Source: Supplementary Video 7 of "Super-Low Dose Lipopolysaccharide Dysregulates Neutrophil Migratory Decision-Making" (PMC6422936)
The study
The authors pre-treat dHL-60 cells (human HL-60 leukaemia cells differentiated with DMSO into a neutrophil-like state) overnight with different doses of bacterial lipopolysaccharide (LPS), then film them in a microfluidic chip with a central cell-loading channel. On each side, straight migration channels (10 × 10 µm in cross-section, about 900 µm long) joined by ladder-like maze rungs lead to an outer reservoir. In other experiments the two reservoirs hold competing chemoattractants, fMLP and LTB4.

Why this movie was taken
Here the cells were pre-treated with super-low dose LPS (1 ng/mL) and no chemoattractant was added. Single panel: bright-field (grey) merged with Hoechst-stained nuclei (blue), which mark the cells. The chip is coated with fibronectin and kept at 37°C. 10x objective, one image every 2.5 min for 5 h; the printed clock runs from 00:00 to 05:00 (hours:minutes). Scale bar 500 µm.

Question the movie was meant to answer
How do LPS-pre-treated cells behave, and where are they found over time, when there is no chemoattractant in the chip?

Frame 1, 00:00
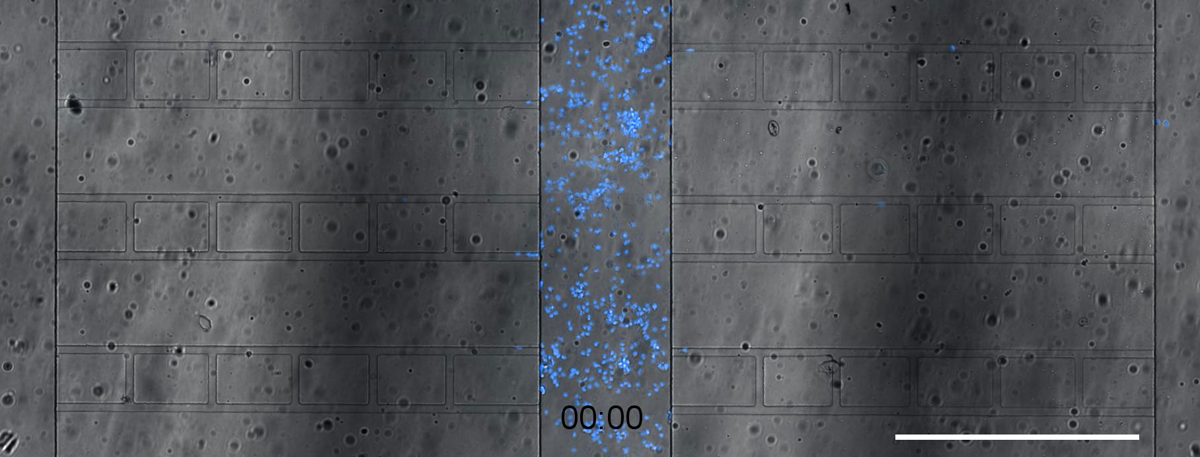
The cells here are dHL-60s, neutrophil-like cells that crawl by pushing out an actin-rich front and squeezing in the rear with myosin II. Normally receptors such as FPR1 for fMLP and BLT1 for LTB4 bias where that front forms, so the cell climbs a gradient. These cells spent the night with 1 ng/mL LPS, which is sensed mainly through TLR4 and in other work can prime or reprogram neutrophils without itself providing a direction. With no chemoattractant in either reservoir, the movie asks what motility remains: whether the cells stay put, wander equally to both sides, or disperse on their own. The 10 × 10 µm lanes are about as wide as a cell, so a cell that enters is confined to moving forward or back, or turning at a rung.

At the start, nearly all Hoechst-marked cells lie in the loading channel, some single and others in clumps, which probably reflect settling and cell-cell adhesion during loading. The lanes are almost empty. A few nuclei sit at lane entrances on both sides, some drawn out along the lane as though squeezed, and isolated ones lie farther out. Loading flow could have carried these in, so they are a baseline and not yet evidence of migration.

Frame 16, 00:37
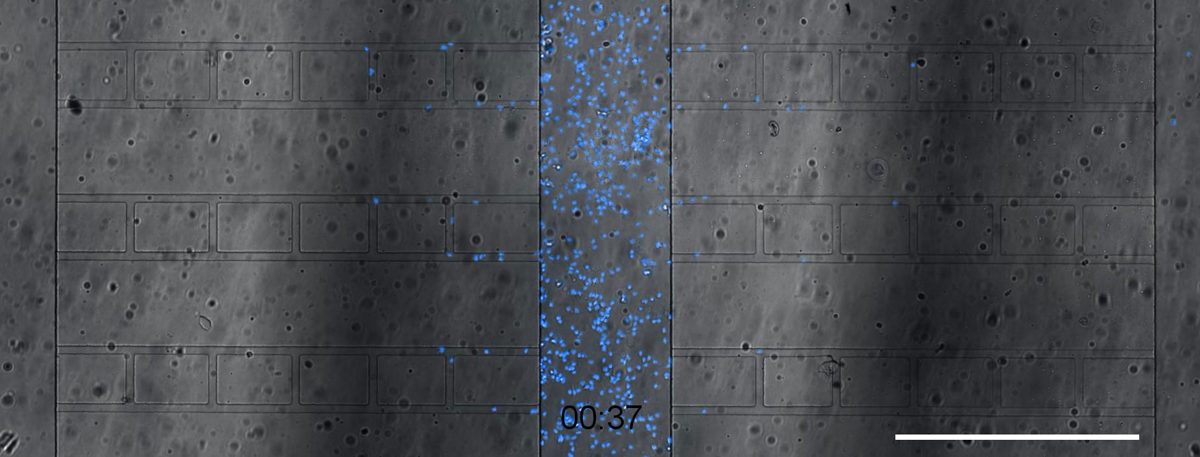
The primed cells are crawling out of the loading channel on both sides without any added attractant, so they can polarise and keep moving on their own. Hoechst-marked nuclei advance stepwise from the lane entrances, and by 00:37 about 24 occupy the left lanes and 18 the right. The leading cells are about 350 µm out, averaging roughly 10 µm/min; the typical lane cell covers 6 to 7 µm/min, close to the average reported for DMSO-differentiated HL-60s in narrow channels with attractant (PMC7804120).

Flow is a poor explanation: cells leave in opposite directions, some turn into rungs, and two isolated cells farther out on the right follow their own paths. One crawled about 120 µm back toward the loading channel, then turned outward again; the other moved outward and paused at a rung. Confinement probably stabilises a single actin front, giving each cell persistence. Self-made cues such as LTB4, or simple crowding, could add an outward bias, but this movie cannot separate these.

Most cells remain in the loading channel, where most clumps have loosened, probably because these cells are crawling too, although one tight group is still visible.

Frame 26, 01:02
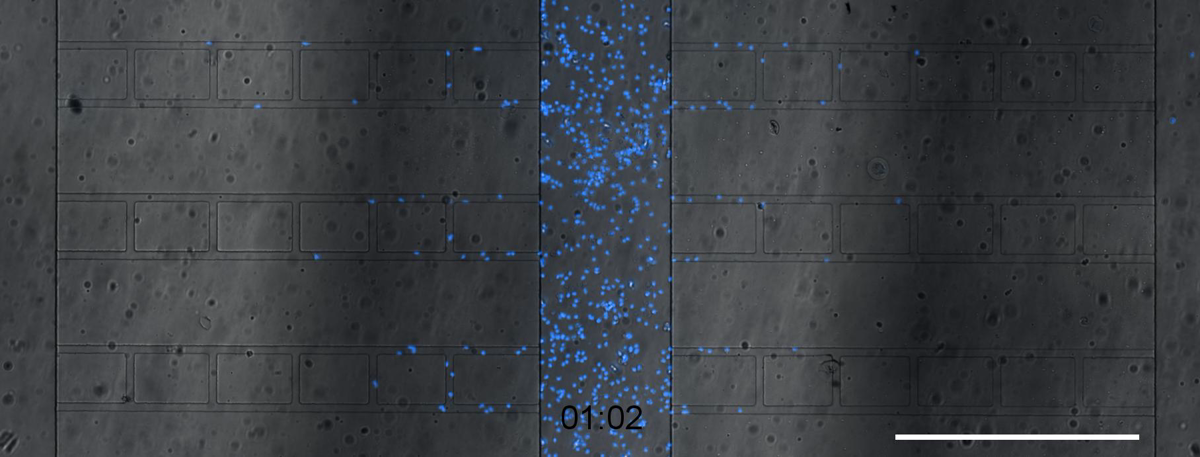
The primed cells are still spreading outward without added attractant, and those that keep one polarity longest now form the leading edge. On the left the foremost cell is roughly 680 µm from the loading channel, up from about 350 µm. That averages about 13 µm/min, at least as fast as the first leg, so exit was not just a release from crowding at the entrance. Lane cells now number roughly 37 on the left and 30 on the right, meaning more cells keep entering.

Motility varies between cells. The two isolated cells on the right make almost no net progress, and rungs on both sides hold cells, probably detouring as fronts re-choose direction at junctions.

The left front has pulled ahead, while the right's new arrivals mostly stay within about 350 µm. A weak drift, uneven loading or chance could explain this; outward movement on both sides argues against flow as the main driver. The loading channel remains the main reservoir, its loose clusters shifting as cells there reposition.

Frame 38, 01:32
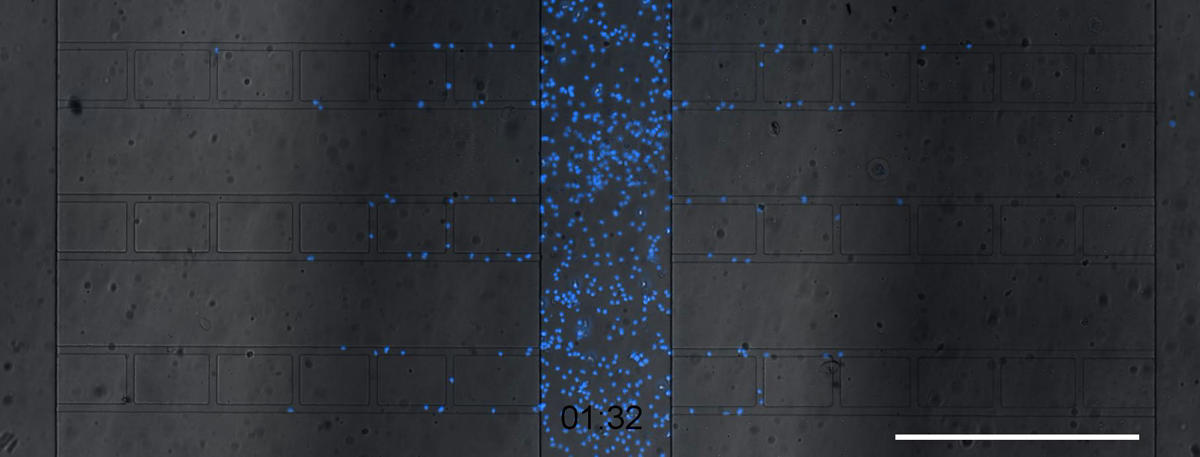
The primed cells are now wandering back and forth instead of extending a steady outward front, as expected when no gradient tells them which end to keep as the front. The leading cell on the left crawled to roughly 790 µm from the loading channel by about 01:15, then reversed, and it is back near 670 µm, at a rung, by 01:32. A follower reached that rung too, at about 01:07, went most of the way along it, doubled back and returned along its original lane to about 450 µm. The leading cell on the right ran outward by about 150 µm to 660 µm by 01:22, then began to lose ground, while another isolated cell hardly moved.

Such reversals probably reflect one actin front collapsing and a new one forming at the former rear. They weaken the case for outward drift or a strong self-made cue.

Lane occupancy still rises, to roughly 43 cells on the left and 37 on the right, and the left front is no longer advancing, so its early lead may have been chance. Cells in the loading channel keep rearranging and remain the majority.

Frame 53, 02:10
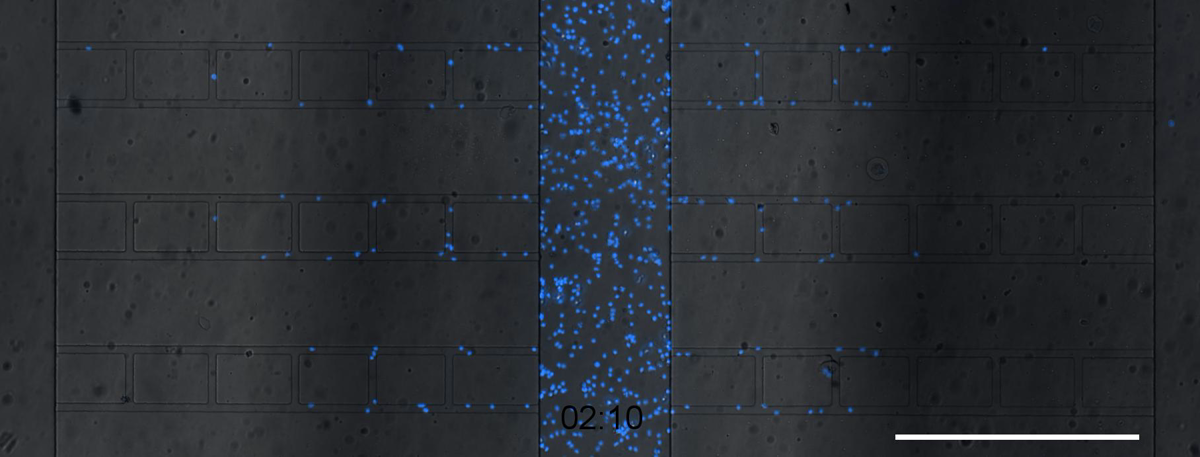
The primed cells keep dispersing by persistent runs broken by reversals, which carry a few far out without any supplied gradient. The leading cell on the left undid its retreat: it crossed the fourth rung, about 675 µm out, between 01:32 and 01:40, crawled outward, crossed the outermost rung between about 01:52 and 02:00, paused at its far end, and now sits roughly 930 µm out, close to the reservoir. On the right, the foremost cell lost ground until about 01:50, then a cell there ran outward at about 12 µm/min to roughly 770 µm. Reversal therefore probably resets polarity without reducing crawling capacity.

Lane occupancy is now nearly equal, at roughly 50 cells per side, further evidence that the early left lead was chance. Most remain within about 500 µm.

In the loading channel, tight groups form around 01:40 and 01:50 but disperse within minutes, leaving cells more evenly spread. Brief adhesion or short-lived local signals such as LTB4 could explain them; sustained swarming does not fit.

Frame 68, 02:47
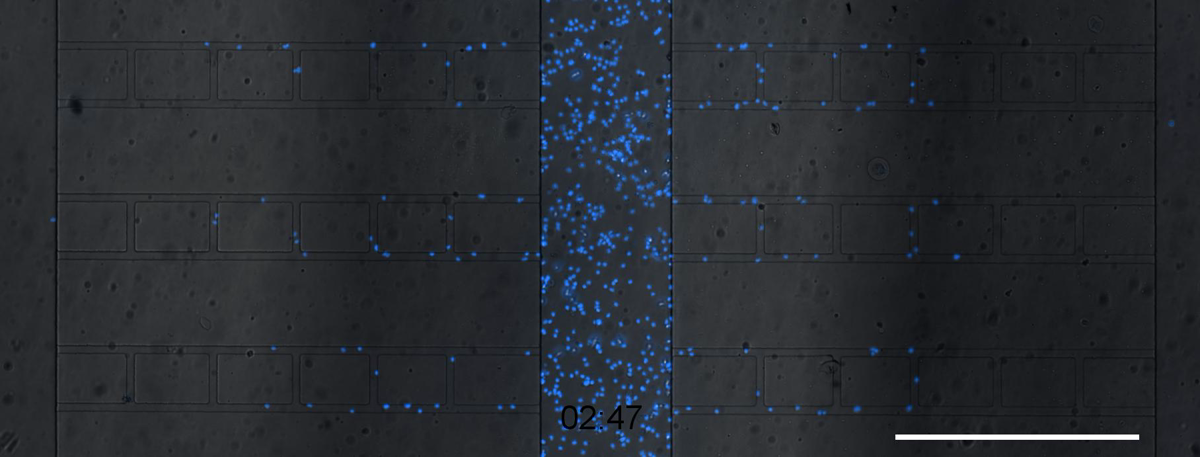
The primed cells can complete the exit without a gradient, but most runs still end in reversal. On the left, one cell waited in the fourth rung, about 675 µm from the loading channel, until roughly 02:12. It then crawled outward at roughly 12 µm/min, reached the lane mouth by 02:40 and now sits just inside the reservoir. Both earlier leaders turned back. The left one retreated from roughly 930 to 690 µm. The right one advanced to about 800 µm, crossed a rung and returned to about 530 µm, so nearness to an empty reservoir does not keep their fronts pointed outward.

Lane occupancy is about 45 on the left and 57 on the right: the left has stopped filling while the right has gained a few cells, a gap too small to show a directional cue. Several right-side cells occupy or flank the third rung, about 500 µm out, where branching probably prompts polarity resets. Groups in the loading channel still form and disperse, so persistent random motility remains the simplest explanation; weak self-made cues are not excluded.

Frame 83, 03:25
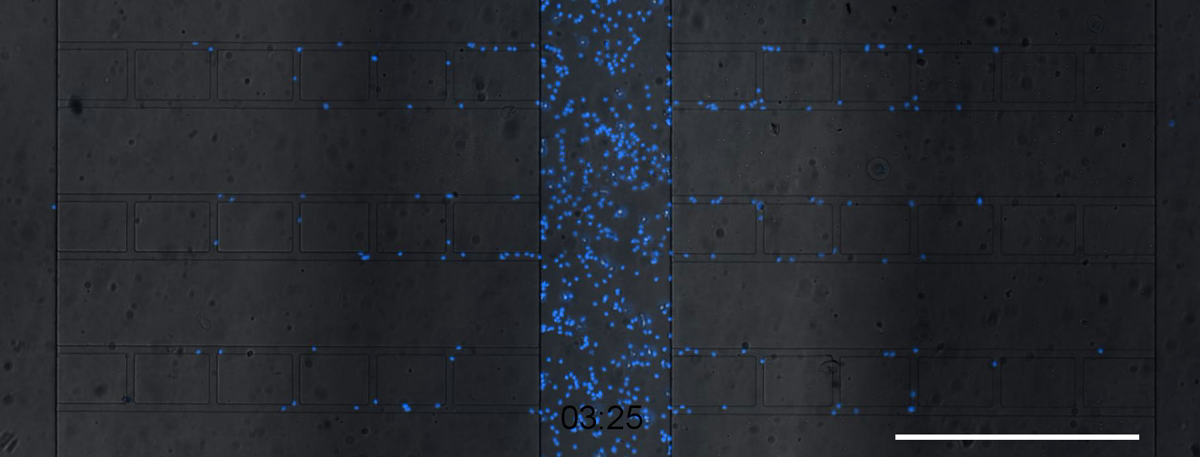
The primed cells keep running and reversing without building an outward front, but those in the lanes are beginning to slow. The typical lane cell now covers roughly 3.5 to 4 µm/min, against 6 to 7 early on, and a few hold one position for 20 min or more. Lane occupancy is roughly 46 on the left and 62 on the right. On the right, two cells travelled close together about 730 to 780 µm out until 03:20. One then ran to roughly 880 µm, while the other apparently turned back into a rung, so neighbours in the same conditions chose opposite polarities. The cell that exited on the left went about 45 µm into the reservoir by 02:55, then returned to the wall and crept back to the lane mouth, probably because nothing draws it farther.

Short files of cells occupy several lane entrances, probably from crowding or following.

In the loading channel, one loose group recurs in the same place for much of this stretch, though its members keep moving. Adhesion or weak local LTB4 signalling could hold it, as could chance crowding, but it does not grow into a swarm.

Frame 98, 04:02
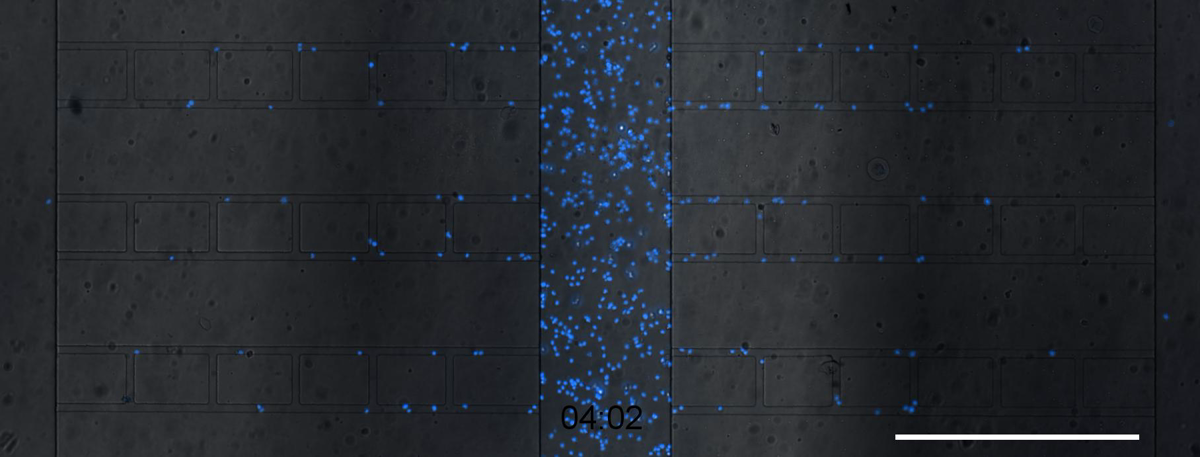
The primed cells can leave on either side without a gradient, now that a second cell has completed the exit, this time on the right. It covered the last stretch of its lane by about 03:37, entered the reservoir by 03:45, then wandered slowly along the wall; the left-hand exiter has been parked at its lane mouth since about 03:27. Empty reservoirs probably give no cue to keep going or return.

Getting close to the exit still does not commit a cell. Behind the right-hand cell, another left a rung and reached roughly 850 µm around 03:50, then backed up to about 780 µm. On the left, one reached roughly 890 µm by 03:55 before reversing.

These runners are increasingly the exception. Lanes hold about 46 cells on the left and 57 on the right, but the typical lane cell now covers only 2 to 3 µm/min and about one in six has not left its place for 20 min. Occupancy has therefore levelled off partly because cells are stopping, not only because returns match entries.

The loading channel's loose group persists but does not grow, while another by the right wall tightens around 03:45 to 03:55, then loosens. This fits transient adhesion or weak local signalling better than self-amplifying LTB4 relay.

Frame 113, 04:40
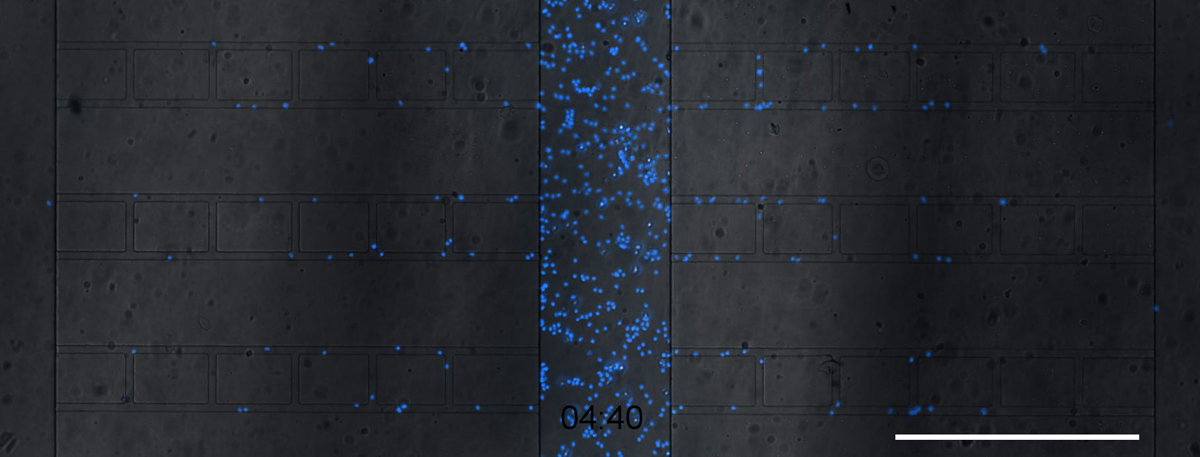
The lanes are falling quiet. The typical lane cell now covers only 1 to 2 µm/min, and roughly four in ten have stayed in one place for the last 20 min, so the steady occupancy of about 46 on the left and 56 on the right reflects arrest as well as balanced traffic. Loading-channel cells slow too, but less. Desensitised motility pathways, stronger adhesion to fibronectin, fatigue in culture or light damage to Hoechst-stained cells could each cause this; the movie does not separate them.

A minority still crawl well. The cell that exited on the right went roughly 65 µm into the reservoir by 04:27, then came back to the wall by 04:40, while the left-hand exiter hardly moved. On the right, the cell about 780 µm out retreated to roughly 620 µm, turned outward to the next rung and crossed it into the parallel lane. On the left, another left a rung and ran from roughly 670 to 830 µm, at about 12 µm/min, so full crawling speed is still possible after four hours.

Two cells in one first rung on the right do not move at all while others gather at its junction, probably blocked in single file. In the loading channel, loose groups persist or tighten without cells converging on one swarm.

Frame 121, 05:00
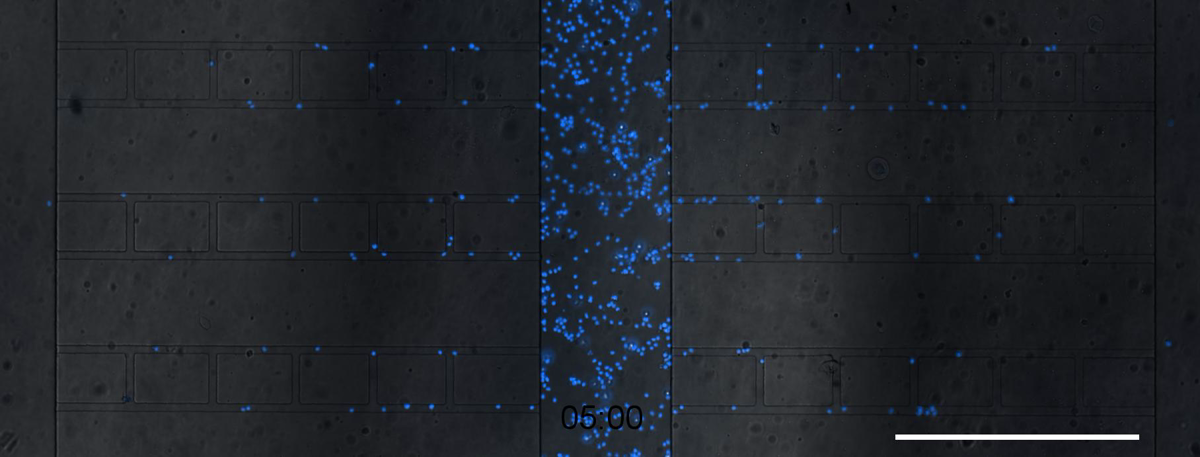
The primed cells end the movie as a largely arrested population with a motile minority. Close to half of the lane cells have not left their place for 20 min, and the typical lane cell covers only about 1 µm/min, so the overall distribution barely changes. Those still crawling keep the earlier habits. On the right, two neighbours crawled outward along one lane; the leader turned into a rung about 670 µm out and the other trailed behind it. In another right-hand lane, a cell backed up from roughly 640 to 540 µm and stopped near others by a rung junction. On the left, one far cell edged out to about 860 µm as another retreated from roughly 835 to 795 µm. The right-hand exiter wandered along the reservoir wall, while the left-hand one stayed put.

About 47 cells occupy the left lanes and 61 the right, most cells remain in the loading channel, and its groups rearrange without swarming. Without attractant, these cells therefore disperse to both sides, but almost none complete the exit, probably because polarity keeps resetting and motility then fades. Without an untreated comparison, this movie cannot show how much of that motility, or its loss, is due to LPS.

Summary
These dHL-60 cells crawl by keeping an actin-rich front and a contractile rear, and attractant receptors normally bias where the front forms. Here, after overnight 1 ng/mL LPS and with no attractant supplied, the cells still polarised and moved. Nearly all began in the loading channel at 00:00. By 00:37 about 24 occupied the left lanes and 18 the right, and by 01:02 roughly 37 and 30, with leaders averaging 10 to 13 µm/min and typical lane cells 6 to 7 µm/min. From about 01:15, reversals and rung detours became prominent, probably as fronts collapsed and re-formed. Lane occupancy levelled off from about 02:10, near 45 to 50 on the left and 50 to 60 on the right. One cell exited on the left around 02:40 and one on the right by 03:45; both stayed near the wall. After about 03:00 the lane cells slowed, to roughly 1 µm/min by the end, when close to half had not left their place for 20 min. A minority still ran and reversed at 05:00. Most cells remained in the loading channel, where loose groups rearranged without becoming a swarm.

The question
Without added attractant, the LPS-treated cells are motile but undirected at the population level, and most lane cells later slow or stop. They disperse to both sides, reverse often and rarely leave the maze. Most stay in the loading channel; lane cells lie mainly in the inner half, with a few farther out, and only two clear exits were seen. Two nuclei in the right reservoir were there at 00:00, so they are not exits. By contrast, in the companion movie of 1 ng/mL LPS cells between fMLP and LTB4, more than a dozen cells are in the LTB4 reservoir by 01:40. The movie answers the question clearly for behaviour and location: compare 00:00, 01:02, 02:47, 04:02 and 05:00. It cannot show what LPS contributed, since there is no untreated comparison without attractant, or exclude a weak self-made cue.

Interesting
1. Lane cells progressively arrest after about three hours. The slowing is certain, its cause is not. It also occurs in the lanes toward LTB4 in both companion gradient movies, with and without LPS, so neither LPS nor missing attractant is needed for it; attractant-stimulated primary neutrophils slow over four hours too (PMC5789854). Test: image sparsely or only at the end to check light damage to Hoechst-stained cells, and add fresh fMLP late to ask whether arrested cells can still respond.

2. Cells gather at certain rungs and junctions, notably the right third rung at 02:47 and one right first rung for much of the movie, where two cells no longer move after about 04:05. Branches may prompt repolarisation, or stopped cells may block others. The clustering is fairly certain, its cause is not. Test: track reversals in branched versus unbranched lanes at low cell density.

3. A loose group keeps reappearing at one place in the loading channel from about 03:05, while others form and disperse, with no swarm. Adhesion, weak LTB4 signalling or chance crowding could explain it; confidence in any one is low. Test: block BLT1 or β2 integrins, and stain for death in case dying cells anchor it.

